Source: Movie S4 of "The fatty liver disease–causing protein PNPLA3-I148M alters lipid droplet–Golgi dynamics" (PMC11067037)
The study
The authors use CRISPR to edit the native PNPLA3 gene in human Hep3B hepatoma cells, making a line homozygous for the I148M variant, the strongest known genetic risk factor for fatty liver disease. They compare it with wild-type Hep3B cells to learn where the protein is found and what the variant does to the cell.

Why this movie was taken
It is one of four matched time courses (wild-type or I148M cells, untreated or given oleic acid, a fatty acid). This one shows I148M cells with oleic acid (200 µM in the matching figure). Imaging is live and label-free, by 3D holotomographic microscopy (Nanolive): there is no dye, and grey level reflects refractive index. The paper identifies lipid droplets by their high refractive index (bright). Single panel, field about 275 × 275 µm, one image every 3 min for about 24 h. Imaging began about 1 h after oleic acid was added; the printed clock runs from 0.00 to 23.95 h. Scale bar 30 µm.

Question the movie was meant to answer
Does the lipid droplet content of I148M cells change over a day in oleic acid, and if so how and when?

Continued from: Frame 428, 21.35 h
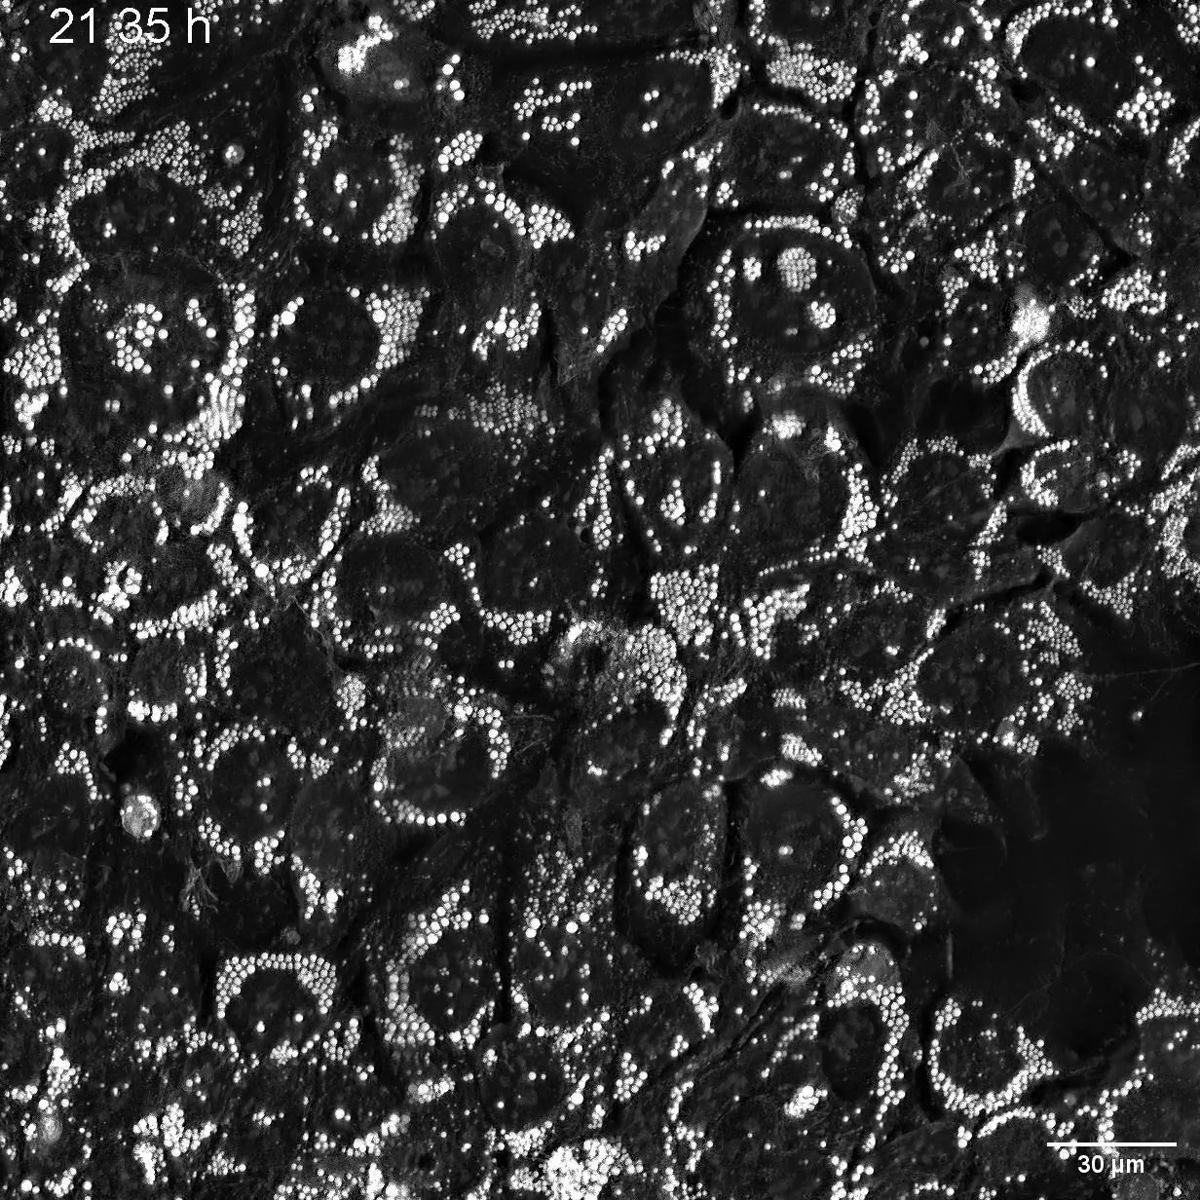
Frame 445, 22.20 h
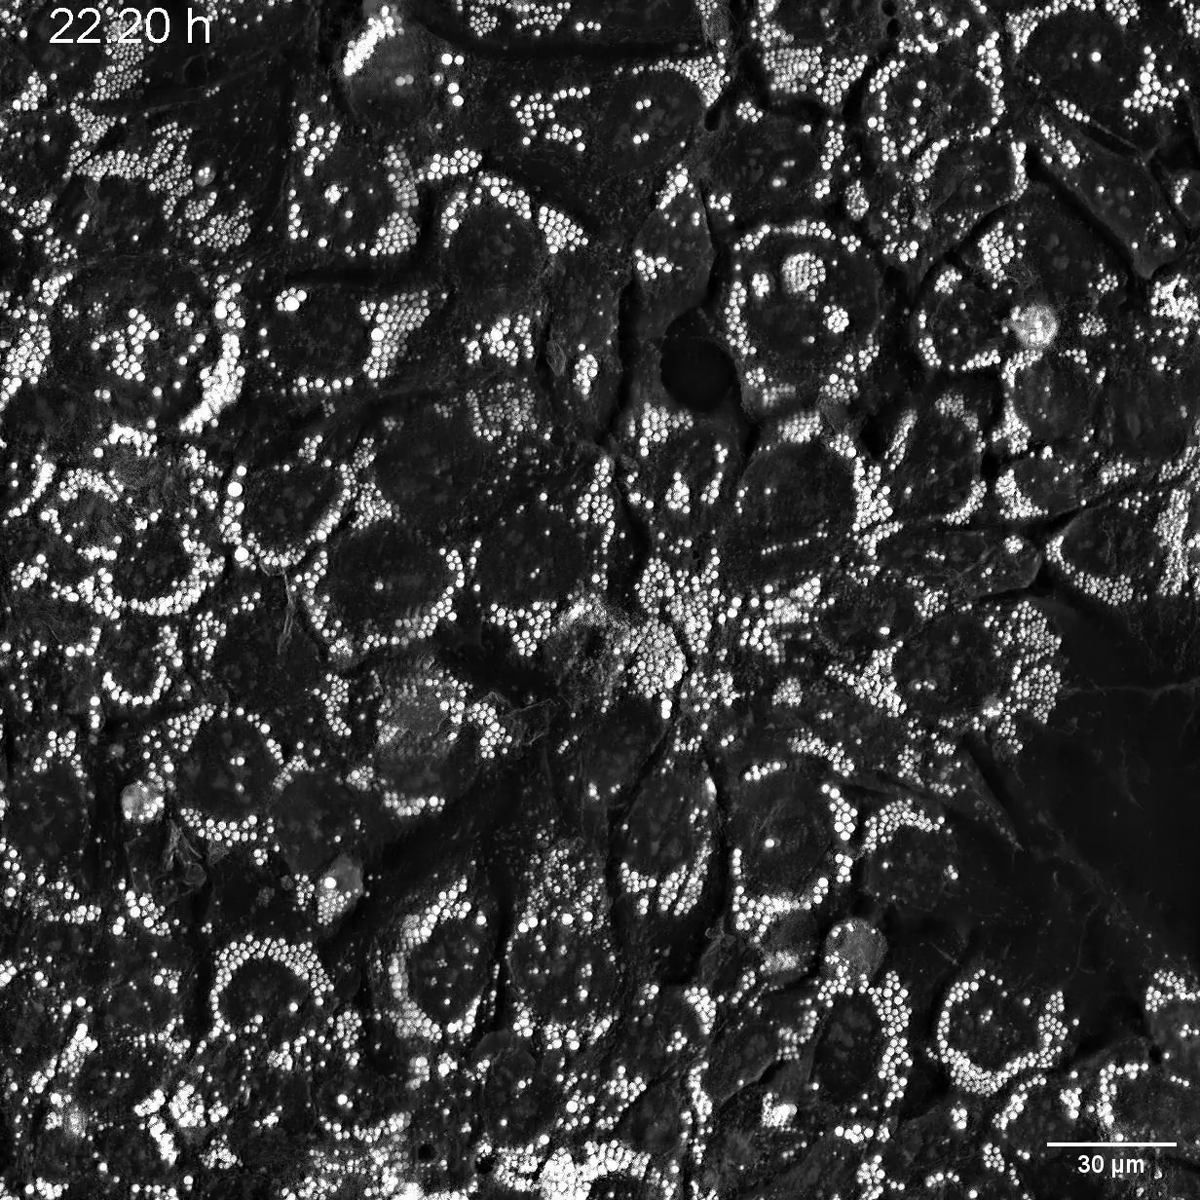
The I148M cells keep reorganising their stored fat as they settle and move, with no clear net gain or loss. At left, an irregular droplet clump joins a perinuclear ring by about 21.65–21.80 h. Above it, the droplet-filled tail of the large neighbour thins where it meets this group, then draws back into a compact band. Retraction and motor-driven transport probably drive this. The hazy body between them broadens into a flat, textured patch, so it is probably spreading cytoplasm. Another cell extends its arc into a nearly complete ring.

The smaller daughter at lower right respreads, and its modest cap opens into a short arc beside a visible nucleus, so the unequal inheritance persists. Faint, droplet-poor lamellae reach into the main gap, probably pushed by actin while the fat stays near nuclei.

A smooth, round low-index space appears beside the upper ring-bearing cell by about 22.05 h, either a vacuole or trapped fluid between cells. The upper-right granular body becomes rounder and less dense, so it no longer shows steady condensation; its identity stays uncertain.

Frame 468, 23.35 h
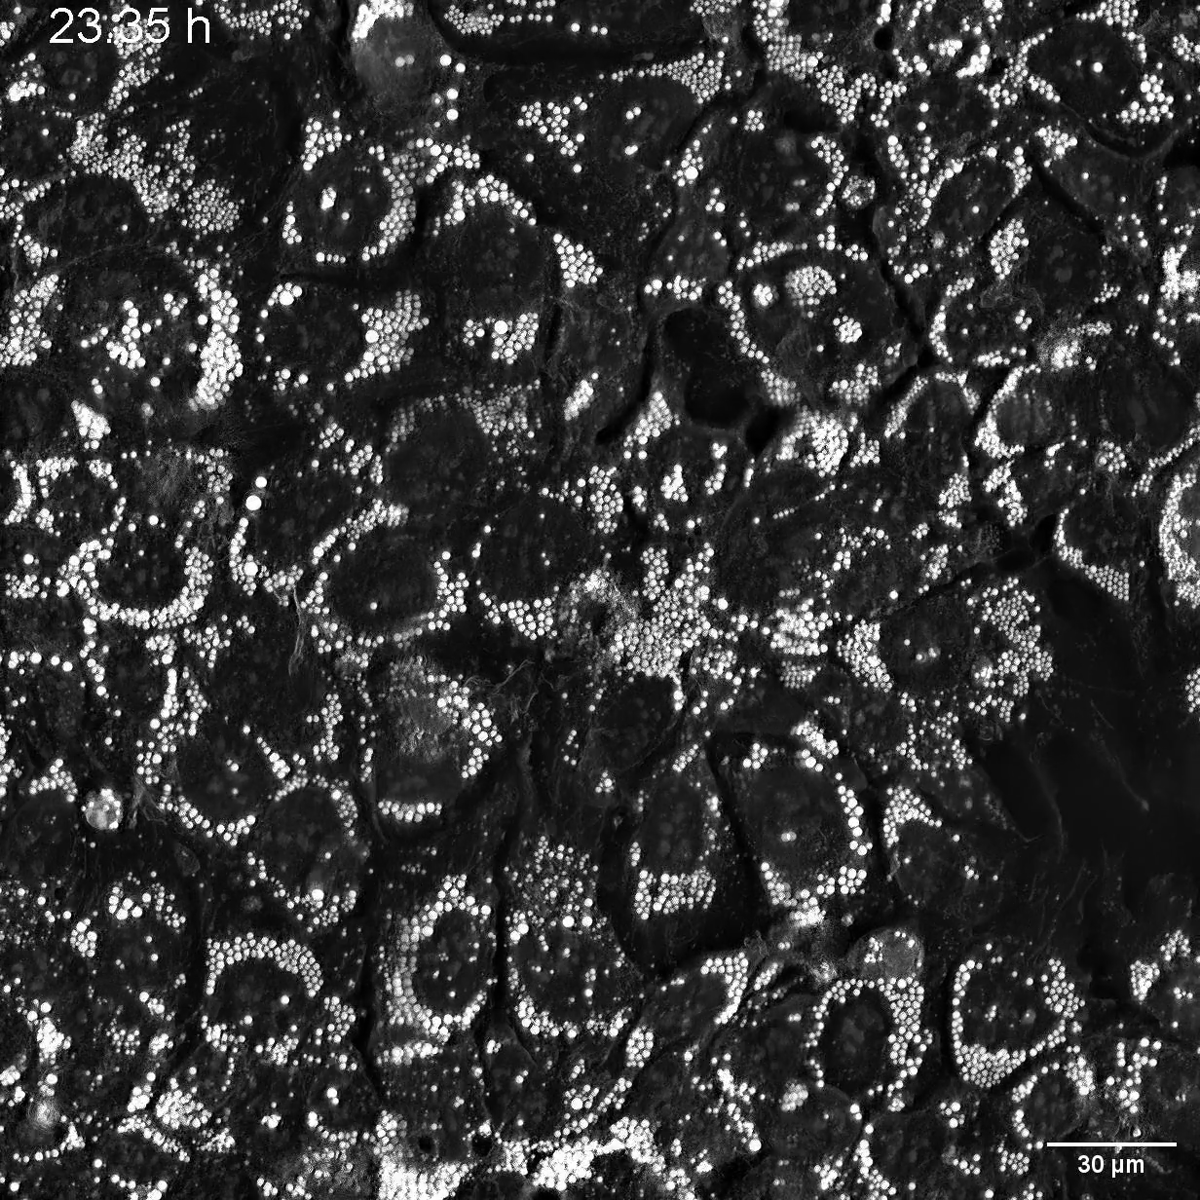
The I148M cells still hold a large fat store and keep reshaping around it, with no convincing new division. Droplet number across the field rises by about 3–4% and droplet area by about 2%, so slow storage probably continues. At lower right, two neighbouring cells pull apart as their shared border narrows and retracts. The left one packs its lower droplets into a compact band by about 22.80 h, while the ring-bearing one elongates, with a single file of large droplets along its edge. Actomyosin tension and crowding probably explain this, since the droplets stay separate. The daughter with the deeper droplet crescent also packs its fat toward one side, so its unequal inheritance persists.

The smooth space beside the upper ring-bearing cell enlarges irregularly and runs into neighbouring borders, while that cell's ring opens. This favours fluid between cells over the vacuole I considered. The upper-right granular body loses its round outline and flattens into a smear, leaving its fate unresolved. At left, the joined clump resolves into a perinuclear ring. Thin, almost fat-free lamellae remain in the main gap.

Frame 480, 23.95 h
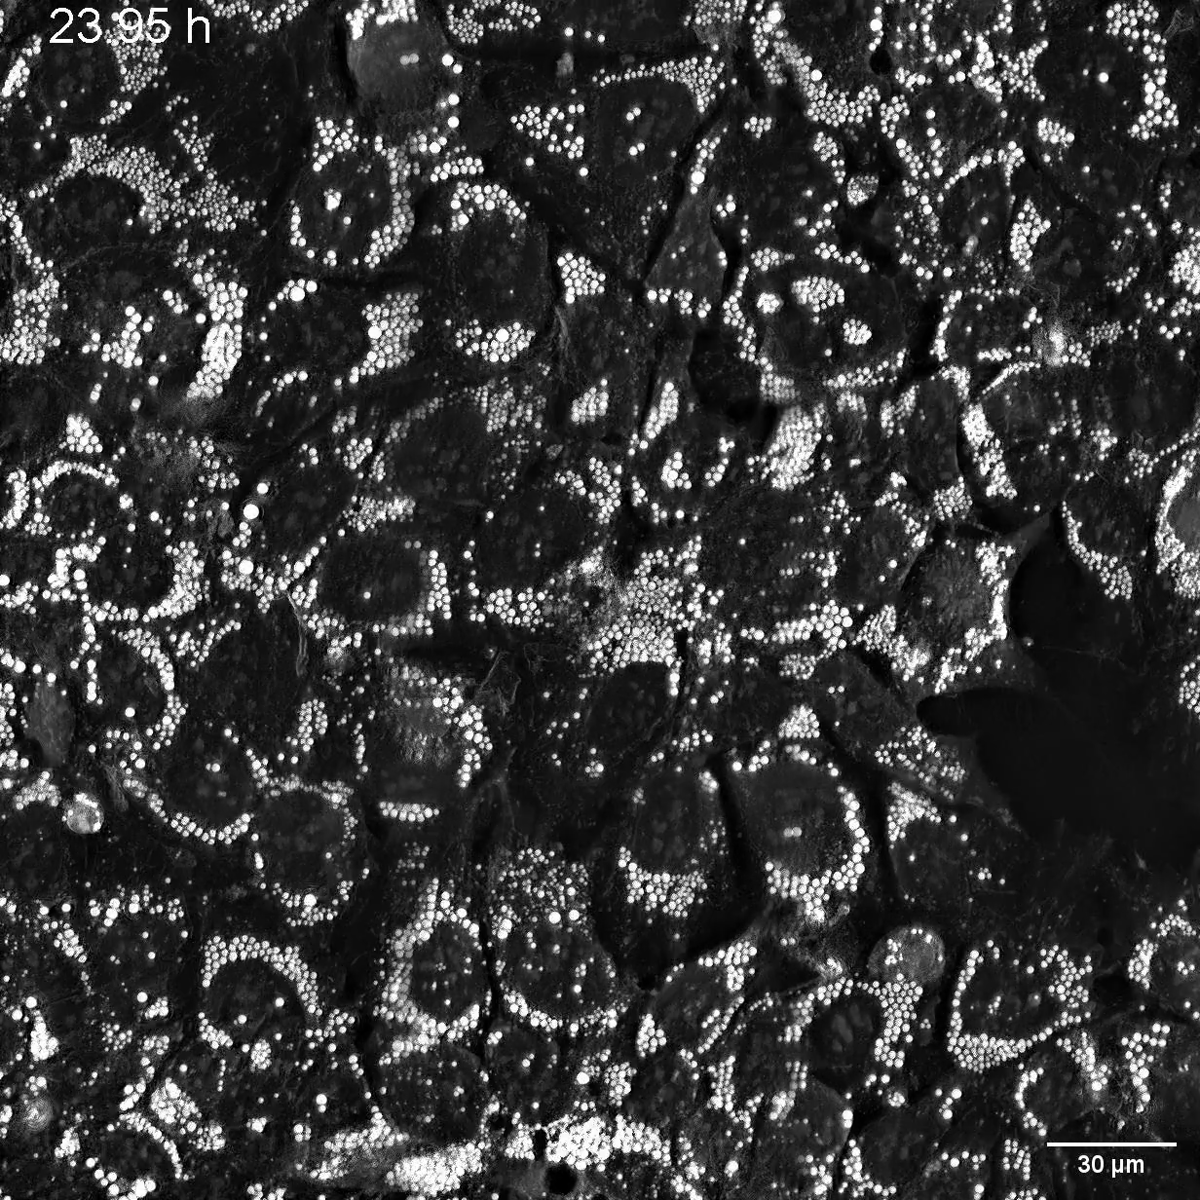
Another I148M cell, bordering the main gap, probably enters mitosis as the movie ends. It is spread, with visible nucleoli, until about 23.45 h. Its nuclear region then turns grainy by 23.65 h, suggesting chromosome condensation and envelope breakdown. Its margins withdraw fastest after 23.75 h, leaving a tethered polygon with droplets banked along its edges, probably excluded by the forming spindle. No clear plate or cleavage is seen, so contraction alone remains possible. Its withdrawal widens the gap. The smooth space beside the upper ring-bearing cell shrinks as a neighbouring margin extends beside it, supporting fluid between cells.

Over the day, droplet content keeps rising and never levels off for long. The share of the field covered by droplets doubles in the first 6 h, from about 3.7% to 7.4%, reaches 9.2% by 12 h and 12.3% at the end. The hourly gain falls from about 15% to 2–3%. Most of it is more droplets, about 1,900 becoming 5,200, each slightly larger on average and mostly perinuclear. Because cells divide meanwhile, the culture must still be adding fat. Whether I148M slows breakdown cannot be read from this movie alone.

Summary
These I148M hepatoma cells take up oleic acid, esterify it into triglyceride at the ER and store it in droplets, while lipases release it again. At 0 h nearly every cell already holds some droplets, much of which probably predates the oleate: untreated I148M cells start at a similar level. Storage is fastest in the first 3 h, when small droplets multiply, and slows as stores gather around nuclei. It does not stop. Droplets cover about 3.7% of the field at the start, 7.4% at 6 h, 9.2% at 11.90 h and 12.3% at the end.

From about 12 h the cells also divide repeatedly. At least ten cleavages are seen between 12.3 and 20.7 h, near 12.35, 13.7, 14.3, 14.85, 14.9, 16.0 (two), 19.4, 19.9 and 20.65 h. Each shares its droplets between daughters. Most of the large gaps open as cells round for mitosis and partly close as daughters respread. Crescents and rings open and close, so clustering is not a measure of content. At 23.95 h the culture is crowded and fat-laden, with no sign of net breakdown and little evidence of widespread death.

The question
Yes: droplet content rises all day, about 3.3-fold in area and 2.7-fold in number. The gain is about 15% per hour at first and 2–3% per hour late, with pauses but no lasting plateau; a third more area is added after 12 h. Most of the gain is in droplet number, with average area per droplet up about a fifth. Part of the late rise reflects a more crowded field, so content per cell needs segmentation. The other movies show what drives it: untreated I148M cells rise only from 3.5% to 4.6% and untreated wild-type cells stay near 2.5–3%. Wild-type cells in oleate rise from 3.2% to 11.5%, a similar fold. So oleate drives the gain, and one field per condition does not show that I148M causes it.

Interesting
1. Division shares fat unequally. Droplets sit in unequal caps beside the probable plate at 20.45 h, and after cleavage one daughter holds about 1.5–1.9 times the droplet area of the other. This could help make loading uneven. I am confident for this cell, not for its generality. Test: track droplet volume through many divisions with a chromatin label, in both genotypes.

2. Some droplet clusters lie within apparent nuclear outlines, in the upper-left cell (11.90–20.45 h) and an upper-right cell (20.45 and 23.95 h). They could be nuclear droplets, which make up 2–10% of droplets in oleate-treated HepG2 cells and rat hepatocytes (PMC5268491), but droplets above the nucleus or in an envelope fold are at least as likely. Confidence is low. Test: confocal stacks with lamin and lipid stains, or electron microscopy.

3. Droplets pack into ordered, even-sized rafts yet rarely appear to fuse: in the upper-left raft they stay about 1.6 µm apart from 3 h to the end. At the end about three-quarters of I148M droplets have at least four close neighbours, against under 60% in the wild-type oleate movie, though the I148M field also holds more droplets. Droplet coats may resist coalescence. I am fairly sure of the packing, unsure of the cause. Test: compare genotypes at matched load, deplete perilipin 2 or CIDE proteins, and track lipid exchange by photobleaching.

